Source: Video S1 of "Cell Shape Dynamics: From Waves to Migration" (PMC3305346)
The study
The authors film the social amoeba Dictyostelium discoideum, extract each cell's outline by computer with a snake (active contour) algorithm, and measure how local shape and local boundary motion change over time, in cells on surfaces and in cells with little or no surface contact.

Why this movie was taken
It is the basic example of a wild-type (AX3) cell, starved and self-aggregating, migrating on a surface. Unless otherwise specified, such cells were developed for 5 hours. The cytoplasm is filled with a fluorescent dye (CellTracker Green), shown here in grey. The coloured line is not a stain: it is the computed outline (400 points), coloured by local boundary curvature. Curvature is positive where the outline bulges outward and negative where it is indented; red is high curvature, and blue is at the low end. The colour scale is cut off at a maximum. Single panel, confocal fluorescence, 40× objective, one frame about every 4 s, about 22 min in total. No clock is printed. Yellow scale bar 5 µm. Parts of other cells may be visible.

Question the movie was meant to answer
How does the shape of the cell's outline change as it migrates, and where are the strongly curved regions over time, relative to the cell and to the surface?

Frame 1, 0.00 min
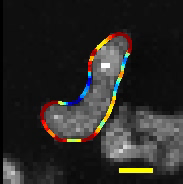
A starved Dictyostelium cell crawls by coupling two activities of its cortex. At the front, Arp2/3-nucleated branched actin pushes the membrane out as pseudopods, while at the rear and along the sides, myosin II contracts and restrains the cortex. After about 5 hours of starvation, cells of this kind typically express cAMP receptors, polarise, elongate and stream toward one another. Adhesion to the substrate turns protrusion and contraction into traction. The dye fills the cytoplasm and reports cell shape rather than actin or myosin, so the curvature of the outline is an indirect readout of where the cortex pushes, pulls or holds. The experiment asks whether strongly curved regions travel with the cell, stay fixed to the surface or move along its edge.

The cell is already elongated, roughly 18 µm long and bent, consistent with a developed, polarised state. Convex curvature is concentrated at its two ends, one narrow and one broad with several curved corners, while one flank is deeply indented at the bend and the opposite flank is nearly straight. The bend may record a recent turn or a pseudopod extended sideways. A single frame cannot tell which end leads. Neighbouring cells lie close to it, as expected in an aggregating population, but no contact is clear.

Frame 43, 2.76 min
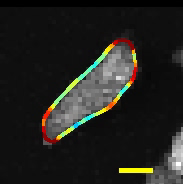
The cell has committed to one front and crawls away from its neighbours at about 9 µm/min, leaving them behind its tail. The narrow end leads. Within the first half minute the broad rear lobe retracts into a slim tail and the deep bend disappears, probably because myosin II contracted the rear cortex and adhesions there released.

The front then repeatedly broadens and re-extends, alternating between pointed and two-cornered shapes, as expected if successive pseudopods push at slightly different angles. A convex corner left beside the front at about 1.4 min appears at mid-cell, then nearer the tail, and by 2.8 min has merged with the rear curvature. Relative to the surface it hardly moves: it shifts by about 1 µm while the cell body advances about 10 µm past it. A bulge on the opposite flank behaves the same way. Retired pseudopods held by adhesion would do this, but so would cortical waves that run rearward along the cell at its crawling speed.

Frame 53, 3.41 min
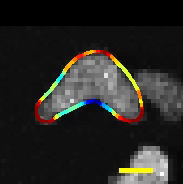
The cell turns sharply by redirecting protrusion from its old tip to one corner of its broad front. Until about 3.1 min both corners are strongly curved and the original tip still advances; then that tip stalls, while the other corner grows into a lobe angled back toward the neighbours. The lobe is dim at first and then fills with dye, as expected if a thin, actin-driven pseudopod expands and cytoplasm flows in.

A deep indentation forms where the lobe meets the old flank, so this concavity marks the inside of the turn. The tail keeps shortening, briefly pinching to a small tip at about 3.2 min before rounding up, probably as myosin II contraction pulls it off a lingering adhesion.

The old tip becomes a convex shoulder on the outside of the bend. It stays almost in place as the cell body moves, which favours surface-fixed curvature here. A neighbour now lies beside the new front; contact or its cAMP may have biased the turn, but splitting of the front began earlier.

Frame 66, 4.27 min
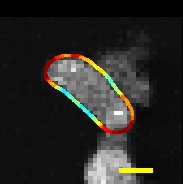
The cell completes its turn by making the lobe its new front and pulling the old body in behind it. Up to about 3.8 min the front extends and narrows beside the dimmer neighbour. The tail shortens and draws up toward the shoulder left by the old tip, and by 4.27 min the two have merged into one rounded rear, probably as myosin II contracts the rear cortex and adhesions release.

The deep concavity inside the bend shifts toward the tail, then flattens as the bent cell becomes a nearly straight rod. It stays roughly in place on the surface, within about 1.5 µm, while the cell moves past it. The shoulder also shifts little at first, but is later drawn in with the rear, so surface-fixed curvature appears to be temporary.

From about 4.0 min the front slows and becomes blunter, with a gap of about 2 µm to the bright neighbour. From about 4.1 min a dim bridge grows across that gap and spans it by 4.27 min. It may be a thin pseudopod of either cell. Contact is likely but came after the slowing, so it may not be the cause.

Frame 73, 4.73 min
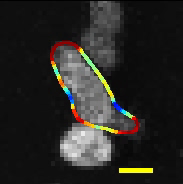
The cell makes a second turn by splitting its blunt front and pushing out one corner, as in the earlier turn. Between 4.27 and 4.33 min the front advances about 2.5 µm into the gap that the dim bridge had spanned. The bridge fills to roughly the cell's own dye level while the bright neighbour's edge recedes, so it was probably the cell's own thin pseudopod, invaded by cytoplasm. The front then presses against that neighbour and widens into two convex corners, with a flatter edge between them at the contact. From about 4.6 min the corner clear of the neighbour grows sideways into a dim lobe, probably another thin pseudopod driven by branched actin and not yet filled. Faint signal ahead of the outline suggests the contour misses its thinnest part.

The other corner stalls. It and the indentation behind it hold their places on the surface to within about 0.5 µm while the rear closes in. A second indentation deepens at the base of the lobe.

The bright neighbour shortens and rounds up against the cell. Contact may have blocked or suppressed protrusion there, though spontaneous splitting could explain the turn. The dimmer neighbour crawls away past the rear.

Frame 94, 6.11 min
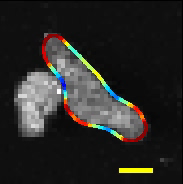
The cell squeezes past the bright neighbour by zigzagging. The dim lobe fills with dye and becomes the new front, and until about 5.2 min it curls around the neighbour rather than away, which weakens my suggestion that contact suppresses protrusion. The front then broadens and blunts. By about 5.65 min it has two corners, and by 5.9 min the corner farther from the neighbour has extended as another lobe, probably through renewed branched-actin growth. In other work, pseudopods that split from an existing one also tend to alternate sides (PMC2668753).

The stalled corner keeps its place beside the neighbour as the cell advances, weakens, and merges into the rear by about 5.9 min. The concavity against the neighbour likewise slips from behind the front toward the rear half. Both stay nearly fixed to the surface, although the neighbour's body may be moulding this indentation. The losing front corner is now a shoulder, and fresh indentations flank the new lobe.

As the dimmer neighbour leaves, a thin, faint strand spans the gap between it and the cell's rear from about 5.45 to 5.7 min and then fades. It is probably a tether drawn out where the two cells adhered. The bright neighbour stays rounded until about 5.4 min, then protrudes away from the contact.

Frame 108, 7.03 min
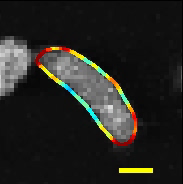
The cell commits to its latest pseudopod and streamlines, advancing past the bright neighbour while the remains of earlier fronts are absorbed into its rear. The front is blunt with two corners at about 6.5 min, then narrows around the corner on the neighbour-facing side. This bends the cell gently that way, a milder version of the earlier corner-led turns.

The indentation against the neighbour shallows from 6.24 min and is gone by about 6.7 min as that flank slides clear, which supports my suggestion that the neighbour's body was moulding it. The shoulder left by the losing front corner drifts rearward and flattens into the tail by 7.03 min. Bulges and indentations on the opposite flank drift the same way relative to the advancing cell, as surface-fixed features would, though rearward waves would look similar.

The rear rounds, then ends in a sharper corner still close to the neighbour, perhaps held by a last adhesion while myosin II contracts. A dye-poor patch near the rear at about 6.4–6.7 min may be a contractile vacuole, or a notch the outline bridges.

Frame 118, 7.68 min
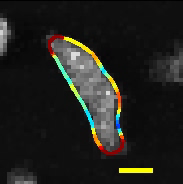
The cell continues its gentle turn by extending a slim new pseudopod and carrying its body past the shoulder left behind. By 7.22 min the blunt front has produced a narrow, dye-poor tip, probably driven by branched actin before cytoplasm fills it. Indentations on both flanks make a neck at about 7.36 min. The tip then brightens and broadens, and by 7.68 min it is blunt again, with its sharpest corner on the outer side and a deep indentation behind it. The front may be preparing another split.

The former outer front corner becomes the shoulder, now near mid-cell. It and an older bulge behind it drift rearward together, with their spacing only slightly increased, as the cell moves away from the bright neighbour. This again suits nearly surface-fixed curvature, although the neighbour is an imperfect landmark because it can move too.

The rear pulls well clear of that neighbour and tapers to a sharp corner, while the concavity beside it flattens, probably through myosin II contraction. Faint signal just beyond the rear could be a retraction fibre.

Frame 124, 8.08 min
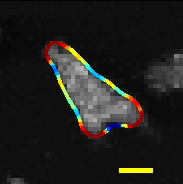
The cell begins a third turn, this time by protruding from its old shoulder, so the front split I suggested at 7.68 min did not happen. The mid-flank shoulder sharpens by about 7.8 min, then grows sideways and forward as a lobe. The lobe is dye-poor at 7.88-7.95 min and fills by 8.08 min, as in the earlier branched-actin-like extensions. A retired front corner can evidently protrude again, so its curvature is not just a passive remnant fixed to the surface.

The existing front stalls and seems to draw back. The cell shortens from about 19 to 15 µm along its old axis, probably because actin growth there fails and cortical tension pulls the tip in. The concavity between the two tips broadens around 7.95 min, then sharpens as the lobe swings forward, leaving a Y-shaped cell with competing ends.

Both flanks indent near the rear, probably as myosin II narrows the tail. The lobe extends on the side of a dim neighbour without touching it; an attractant bias is possible.

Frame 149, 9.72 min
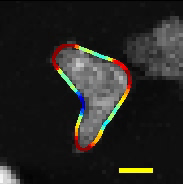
The cell makes its third turn, then splits the new front and starts a fourth. The lobe extends to about 8.3 min, giving a stretched cell roughly 19-20 µm long. The losing front becomes a shoulder that drifts tailward and flattens from about 8.6 to 8.9 min. Its matching indentation slips back too, as nearly surface-fixed features would.

By 8.6 min the new front has two corners. The neighbour-facing one leads first and broadens, then between 9.19 and 9.46 min a lobe grows away from the dim neighbour, probably from the other front corner. It lengthens and fills with dye by 9.72 min, as a branched-actin pseudopod invaded by cytoplasm would. The former front stalls as the outer shoulder while a deep concavity marks the inside of the bend.

A bulge on the neighbour-side flank is absorbed into the rear, which broadens and rounds, probably under myosin II tension. The neighbour approaches the shoulder without clear contact. The turn away weakens my suggestion of attraction to it.

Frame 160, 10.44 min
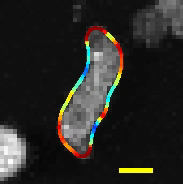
The cell completes its fourth turn by extending the new lobe as its front and drawing the old body in behind it. The fast phase ends by about 9.98 min, with the cell stretched from about 16 to 19 µm. The front then blunts and broadens, and by 10.44 min a dye-poor tip emerges from its side facing away from the bright neighbour it is nearing, probably a fresh branched-actin pseudopod. That neighbour is rounded and stays put, so it is the cell that closes the distance.

The rounded rear sharpens to a point and trails faint material, which separates as the cell moves on. This is probably a retraction fibre or membrane shed from a lingering adhesion as myosin II pulls the rear free. The material stays nearly where it was left on the surface. The inner concavity does too: it shifts less than 1 µm while the cell body advances about 6 µm, which shows that this curvature is nearly surface-fixed. It also shallows as the bend straightens.

The outer shoulder nears the rear and softens. The dim neighbour's tip reaches it around 10.1–10.2 min, perhaps in brief contact, then parts from it.

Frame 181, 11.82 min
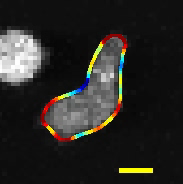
The cell zigzags: it first follows the dye-poor tip away from the bright neighbour, then makes a fifth turn by protruding from its opposite front corner. The tip narrows at 10.64 min, then fills and broadens by 10.90 min, as a branched-actin pseudopod invaded by cytoplasm would. The bypassed neighbour-facing corner becomes a shoulder, which passes from mid-cell to near the rear by 11.36 min. The neighbour itself stays put, and both this shoulder and the indentation on the opposite flank shift by only about 2 µm on the surface, while the cell body advances about 13 µm over the interval. They are therefore nearly, though not perfectly, surface-fixed.

By 11.16–11.36 min the front is blunt and two-cornered. Between 11.36 and 11.56 min the corner on the neighbour's side quickly extends a lobe, which fills and blunts by 11.82 min. The other corner stalls as the outer shoulder, and a deep concavity forms inside the bend. The lobe does not touch the neighbour, so contact cannot explain this turn; alternating pseudopods or an attractant bias could. The slim rear follows, probably drawn in by myosin II.

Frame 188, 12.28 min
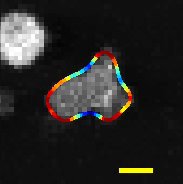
The cell begins a sixth turn: its front stalls, its rear draws in, and its outer shoulder starts protruding again. The slim rear shortens steadily by about 5 µm, probably through myosin II contraction and adhesion release, while the blunt front barely advances relative to the rounded bright neighbour. The cell compacts from a bent rod into a three-ended shape.

From about 12.08 min the shoulder sharpens, then pushes away from the neighbour as a broad, two-cornered lobe. It is dye-poor at 12.28 min, as a young branched-actin pseudopod would be. This is the second retired front corner to revive, after the third turn, so such shoulders probably remain able to protrude. Cytoplasm squeezed forward by the contracting rear could help.

A new deep indentation separates the lobe from the stalled front. The older concavity inside the bend holds its position relative to the neighbour and shallows as the rear tip closes on it, again suggesting temporarily surface-fixed curvature. Which end will win is undecided.

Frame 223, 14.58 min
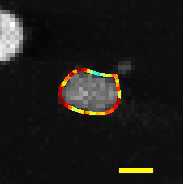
The cell finishes its sixth turn by reversing its polarity, then pauses and compacts. The new lobe fills and wins by 13.07 min. The front it replaces does not become a shoulder but the cell's new rear, while the old tail draws in to a blunt shoulder on the flank, and the concavity behind the lobe flattens. From then until about 14.5 min the new front holds its place on the surface to within about 0.2 µm. A front corner at 13.40 min, with a deep indentation behind it, briefly suggests another split but softens again. The rear closes in at about 2 µm/min, then at about 10 µm/min after 14.3 min, shortening the cell from about 14 to 9 µm. The shoulder made from the old tail shifts only about 1 µm meanwhile.

Weakened branched-actin growth with continuing myosin II contraction would explain this. The outline's area falls from about 75 to 46 µm², which suggests that the cell rounds upward, perhaps with less adhesion, and convex curvature is now spread around most of the edge.

From about 14.1 min a very faint haze spreads beyond the front, perhaps a dye-poor sheet that the outline misses, so protrusion may already be resuming. At 14.58 min a small dim patch also appears beyond the one sharp corner, perhaps the tip of a thin pseudopod or part of another cell.

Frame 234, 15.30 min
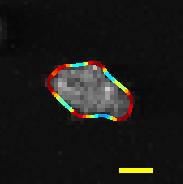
The cell ends its pause by restarting protrusion, pushing a new front away from the bright neighbour and stretching from about 9 to 13 µm. The front grows fast until 14.84 min, gaining about 4 µm as a dye-poor lobe that then fills, and slows afterwards. Renewed branched-actin growth and restored adhesion probably drive this, and the larger outline suggests that the cell flattens again. The rear follows more slowly, by about 2 µm.

The dim patch beside the old corner was very probably the cell's own thin pseudopod: its base fills and joins it to the body at 14.97 min as a sharp bump, which broadens by 15.30 min. This side pseudopod loses to the front and becomes a shoulder. It keeps nearly constant spacing from the receding neighbour while the cell advances, supporting surface-fixed curvature.

Another faint patch ahead of the front is reached by 15.30 min, probably also thin protrusion. Indentations now flank the front, forming a shallow neck.

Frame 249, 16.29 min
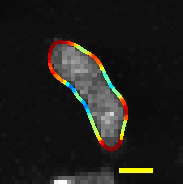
The cell recovers full elongation by advancing in two steps, stretching from about 13 to 18 µm and bending its path toward another cell. By 15.50 min the front is blunt and two-cornered. By 15.63 min one corner has become a narrow lobe with a dye-poor tip, and the losing corner is the outer shoulder. Lengthening slows around 15.76–15.96 min while the lobe fills and blunts. A second extension from one side of the blunt tip follows by 16.16 min, probably another burst of branched actin, leaving a second shoulder.

The first shoulder and the deep concavity opposite it pass rearward along the cell together while the front pulls away and the rear closes in. On the surface both stay within about 1 µm of where they formed, although the cell body advances about 6 µm over the interval, so this curvature is again temporarily surface-fixed. The earlier side pseudopod's shoulder flattens into the rear by 16.16 min.

A bright cell appears ahead, not yet touching. Attraction to it could bias the turn, but front splitting alone would suffice.

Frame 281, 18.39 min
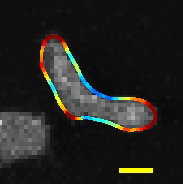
The cell shortens while its front stalls, then throws out a large thin protrusion, splits it into two competing pseudopods and turns sharply away from the neighbour. From about 16.35 to 17.2 min the front holds its place about 3–4 µm from the neighbour, which does not clearly touch it. Until about 17.0 min the cell contracts from about 18 to 14 µm and its outline shrinks by nearly a third, probably because branched-actin growth weakens while myosin II keeps drawing in the rear. The two older shoulders flatten.

By 17.2–17.4 min a faint streak reaches out from the still rounded front, past the neighbour's corner and then away from it, probably a thin sheet with little dye. Between 17.34 and 17.53 min cytoplasm fills it and the front jumps about 5 µm, first as a narrow neck and then as two corners, one beside the neighbour without clear contact and the other pointing away. The second wins, gaining about 5 µm more by 18.0 min, then slows, fills and broadens. This turn weakens my suggestion of attraction to that cell.

The loser stalls as a sharply convex outer shoulder. After shifting by about 2 µm it ends within about 1 µm of where it formed, while the cell body moves about 7 µm, so it too is roughly surface-fixed. The deep indentation inside the bend broadens and becomes shallower as the rear follows.

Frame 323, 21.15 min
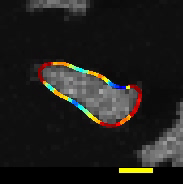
The cell crawls on by a tight zigzag, extending alternate corners of its front while its rear catches up. The bent body straightens by 18.85 min behind a blunt front. One front corner becomes a narrow tip by 19.31 min, then is bypassed. The next square front extends that same side by 20.69 min, and a small corner then sharpens on the other side by 21.15 min. Branched-actin bursts probably alternate there. None wins a sharp turn, and the cell shortens from about 20 to 15 µm as myosin II probably draws in the rear, which trails faint material.

Two bypassed front corners on the flank show surface-fixed curvature well. Each passes from near the front to mid-cell or behind, yet moves less than 1 µm on the surface over about a minute (18.5–19.4 and 19.5–20.6 min), while the cell body advances 8–9 µm. Indentations between such corners hold nearly as well. A corner of the later square front slides rearward by 1–2 µm and flattens between 20.6 and 21.0 min, so the fixation is again temporary and not equally firm everywhere.

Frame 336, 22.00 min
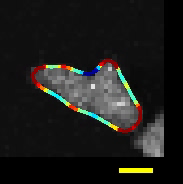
The cell splits its front again, and the corner nearer the pointed neighbour wins. The other corner grows sideways by about 2 µm until 21.54 min, then stalls. The winner surges about 2 µm between 21.54 and 21.74 min and extends more slowly afterwards, as a burst of branched actin would. The neighbour draws back and no contact is clear, so an attractant bias remains possible.

Two edges of the recorded field now give a direct surface reference. From 21.54 to 22.00 min, the losing corner and the deep indentation behind it stay in place to within about 0.5 µm, while the front advances and the rear follows by about 1 µm. This agrees with the earlier turns: the curvature is surface-fixed, probably held by adhesion, rather than carried with the cell. The retreating neighbour would have been a misleading landmark here.

Fixation is selective: the indentation between the two corners flattens as the front fills out, and the older shoulder on the opposite flank softens into a weak bulge.

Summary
This Dictyostelium cell crawls at about 7 µm/min by repeatedly splitting or redirecting its front, feeding the winning pseudopod with cytoplasm and drawing in its rear. Branched actin probably drives the extensions and myosin II the retraction, but the dye shows neither. By 2.8 min the cell has one clear front. It then turns by letting one front corner grow while the other stalls as a shoulder (3.4, 4.7, 9.7 and 11.8 min). Twice a shoulder left by an earlier front protrudes again and becomes the new front (8.1 and 12.3 min); the second time the cell reverses, and its previous front becomes the rear. From about 13.1 to 14.5 min the front holds still while the rear closes in, so the cell compacts to about 9 µm. It then restarts, reaching about 18 µm by 16.3 min. The front stalls again until about 17.3 min, then a thin protrusion fills, splits and turns the cell away from a neighbour by 18.4 min. A zigzag and a final split follow, leaving at 22.0 min a leading front, a stalled side corner and a tapered rear.

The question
Largely answered for this cell. The front and rear usually stay strongly convex and travel with the cell, and new bulges arise mainly as front corners. Bypassed corners, with an indentation inside the bend, pass backward along the cell and merge into the rear. On the surface most of them barely move. Across the movie, such bulges and indentations drift by typically 1–2 µm/min, with almost no net motion along the direction of travel, while the cell body passes them at 7–8 µm/min. Clear cases are the corner left at 1.3–2.4 min, the stalled corner at 4.3–5.3 min, the inner concavity at 9.3–10.5 min and the bypassed corner at 18.5–19.4 min, each moving about 0.2–0.7 µm. The field edges confirm it at 21.54–22.00 min. Fixation is temporary and selective: features flatten or are swept in when the rear arrives. Cortical waves running rearward at the crawling speed and passive anchoring of old pseudopods look alike here; cells without surface contact must separate them.

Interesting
1. Retired shoulders revived at about 7.8–8.1 and 12.1–12.3 min. Old fronts may keep local signalling or actin-building capacity. I am confident of the revival, unsure of the cause. Imaging active Ras and F-actin reporters could show whether activity persists or restarts, and how often shoulders revive compared with flat flanks.

2. The cell compacted at 13.1–14.6 min, its outline falling to about half its usual area, and then restarted. It may have rounded upward through weaker adhesion or stalled actin growth while contraction continued. The shortening is clear; the height change is a guess, and a faint haze ahead of the front from about 14.1 min suggests a thin sheet that the outline missed. Z-stacks with interference reflection would test adhesion, and myosin II mutants the contraction.

3. New lobes often appeared dye-poor and then filled (for example 4.1–4.4, 7.88–8.08 and 17.2–17.6 min). This suggests a thin sheet that later thickens, so the outline's sudden jumps partly record filling rather than protrusion. A bleb or a lobe outside the focal plane could also look dim. I am moderately sure of the sequence. Fast three-dimensional imaging with membrane and F-actin markers, plus Arp2/3 inhibition, would distinguish these.

